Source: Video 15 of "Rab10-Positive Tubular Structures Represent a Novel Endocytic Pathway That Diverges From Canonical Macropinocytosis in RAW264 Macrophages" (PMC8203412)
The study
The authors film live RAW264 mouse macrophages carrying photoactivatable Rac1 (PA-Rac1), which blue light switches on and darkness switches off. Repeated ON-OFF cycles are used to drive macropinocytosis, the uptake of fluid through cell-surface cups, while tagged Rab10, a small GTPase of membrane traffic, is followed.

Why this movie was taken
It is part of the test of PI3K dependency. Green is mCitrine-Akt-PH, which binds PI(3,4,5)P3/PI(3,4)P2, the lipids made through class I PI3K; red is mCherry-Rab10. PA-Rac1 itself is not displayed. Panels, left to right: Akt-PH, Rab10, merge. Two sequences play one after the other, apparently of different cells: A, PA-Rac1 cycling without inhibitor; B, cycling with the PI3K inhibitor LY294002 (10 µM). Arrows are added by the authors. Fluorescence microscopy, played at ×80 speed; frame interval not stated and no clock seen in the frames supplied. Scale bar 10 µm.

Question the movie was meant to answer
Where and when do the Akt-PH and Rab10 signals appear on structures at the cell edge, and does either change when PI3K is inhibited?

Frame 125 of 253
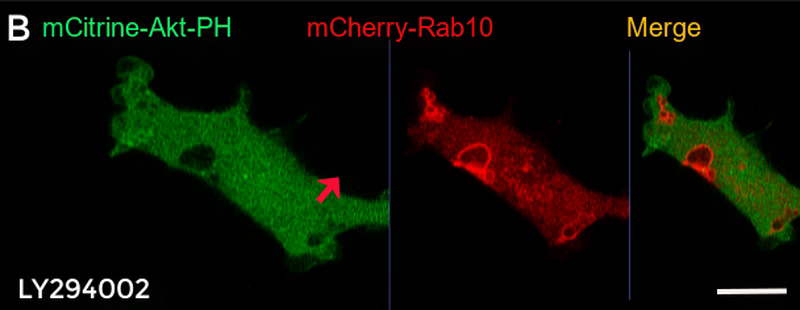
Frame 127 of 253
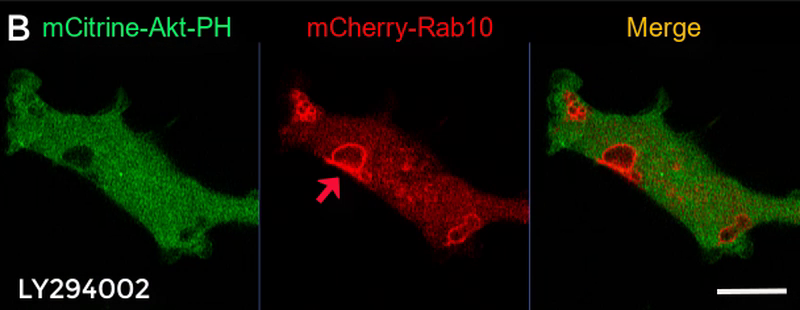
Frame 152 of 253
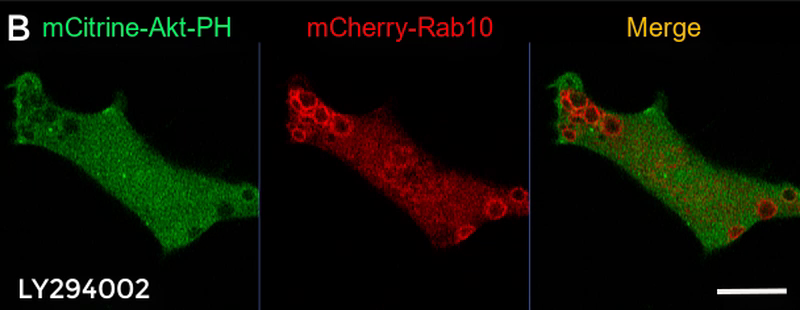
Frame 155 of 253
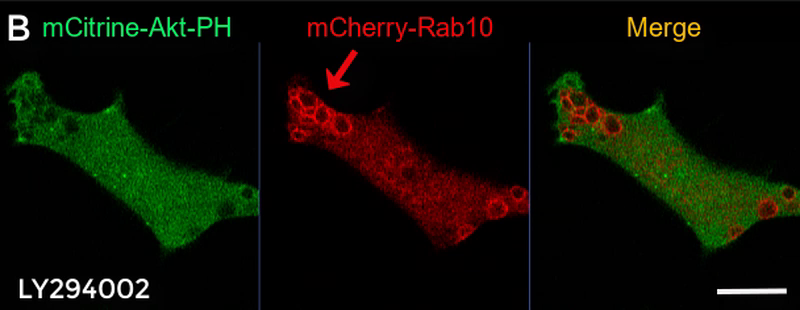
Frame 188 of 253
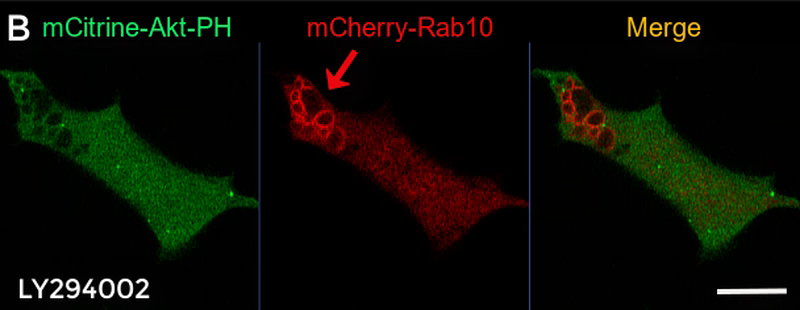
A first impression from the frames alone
Voids appear first and gain a Rab10 coat later, with no detectable Akt-PH enrichment. In the frames, the compartment behind the tip goes from a faint Rab10 edge (144) to a thick ring (151-158). A later void goes from hazy (187) to a sharper rim (194-201). Akt-PH shows only dark lumens in diffuse probe throughout. Neighbouring rings are sharp in the same frames, so refocusing is a weaker explanation. Recruitment after the cavity opens, rather than mere persistence, is the direct sign that Rab10 arrival may not need high PI3K lipid. The background poses this question. The delay between cavity and coat is the part that needs explaining. It is inference that these cavities are surface cups and that inhibition was effective.

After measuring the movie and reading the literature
Weak Rab10 coat strengthens as cavity grows
In one macrophage treated with a PI3K inhibitor, the Rab10 coat of one of three cavities examined strengthened two- to fivefold after the cavity appeared, but weak Rab10 was probably there from the start, much as the authors already plot for an untreated cell.

The reader proposed that, in a macrophage treated with LY294002, cavities open bare and gain Rab10 later, without Akt-PH. What cannot be tested comes first: there is no z-stack and no membrane or fluid marker, so a bare membrane cannot be told from one coated in another plane. I examined three cavities in one cell. None supports a coat-free stage; one supports later strengthening.

That one lies behind the ruffled tip. Its lumen appears as a dark hole in diffuse Akt-PH at frame 136, and no Rab10 ring can be resolved until 143-145. A full coat at that size should have been visible. But summing Rab10 over the whole cavity, which needs no resolved ring, finds a weak excess from the first images, about two to three and a half standard deviations above ordinary cytosol. A Rab10-negative cavity in the untreated sequence shows a clear deficit instead, although cell, size and display differ. So the coat is probably weak at first, not absent. Per length of membrane it then grows about twofold in a wide aperture and four- to fivefold in a tight one.

The second cavity contradicts the claim. Rab10 above cytosolic level covered its already dark Akt-PH lumen and fell as the rim sharpened, as when a coated cup drifts through the plane. Sharp neighbours do not exclude this. The third showed a Rab10 spot while its lumen formed.

Akt-PH gave no measurable ring on the first cavity, while the same probe is bright on a cup in the untreated sequence. LY294002 is known to clear Akt-PH from ruffles while cups still form and collapse. That inhibition worked in this cell, that the cavity was an open cup, and that Rab10 came from the cytosol and not from the adjoining coated cluster are all inferred.

The source already contains the biology. It reports Rab10-positive cups without Akt-PH under inhibitor and concludes that recruitment is PI3K-independent. Supplementary Fig S1B plots the same course in an untreated cell: weak Rab10 on a visible cup for about 30 s, then a doubling by 70 s. By eye, cups in Movies 9 and 14 also brighten after they can be seen. Figures 1 and 6 add no order of events.

What is left is one cup under inhibitor following roughly the untreated course. My earlier statement of a bare interval of 40-50 s is withdrawn.

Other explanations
(a) Section effect: best explanation of void 2 (about 85%). For void 1 about 20%: its lumen also grows as it would when moving into plane; a patchily coated cup met at a poor region would give the same rise. Against: no red cap over its core.
(b) Fusion with, or membrane flow from, the brightly coated adjoining cluster instead of recruitment: about 15%, not separable; void 1 comes to touch the cluster. It overlaps with the best explanation, since the coat still strengthens.
(c) A strictly coat-free cavity, then recruitment (the reader's version): about 8%; the aperture test speaks against it.
(d) Full coat hidden only by small size: under 5%.
(e) Splice, duplicates, bleaching: the splice (153-154) falls within the late rise but those frames were excluded; bleaching acts the other way.
(f) A brief Akt-PH pulse between images about 10 s apart: not excluded, unlikely.

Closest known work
PMC8203412 (source, opened) is nearest: same PI3K conclusion and, without inhibitor, the same weak-then-strong Rab10 course (S1B). What is left as new is only that one cup under LY294002 follows a similar course. PMC8355319 (passages opened): LY294002 removes Akt-PH from ruffles while cups form and collapse unsealed; the extracts do not concern Rab10. PMC4179697 (passage opened): LY294002 blocks macropinosome formation but not ruffling; the extract does not concern Rab10. PMC7221108 (abstract only): RAB8 and RAB10 co-recruited by LRRK2 to maturing phagosomes, a later compartment.

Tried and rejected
My first reading, that void 1 was uncoated for about 40-50 s, is withdrawn: the aperture test finds weak Rab10 from 136-137. First track was seeded on the wrong compartment. Second tracks let neighbouring rings into the profile; even so red just outside the early lumen was already 1.15-1.35 of cytosol, which also speaks against a bare stage. Void 2 radial fits failed; only core intensities are used. Radius-tied refits often hit their limit. The sequence A cavity is an imperfect negative control.

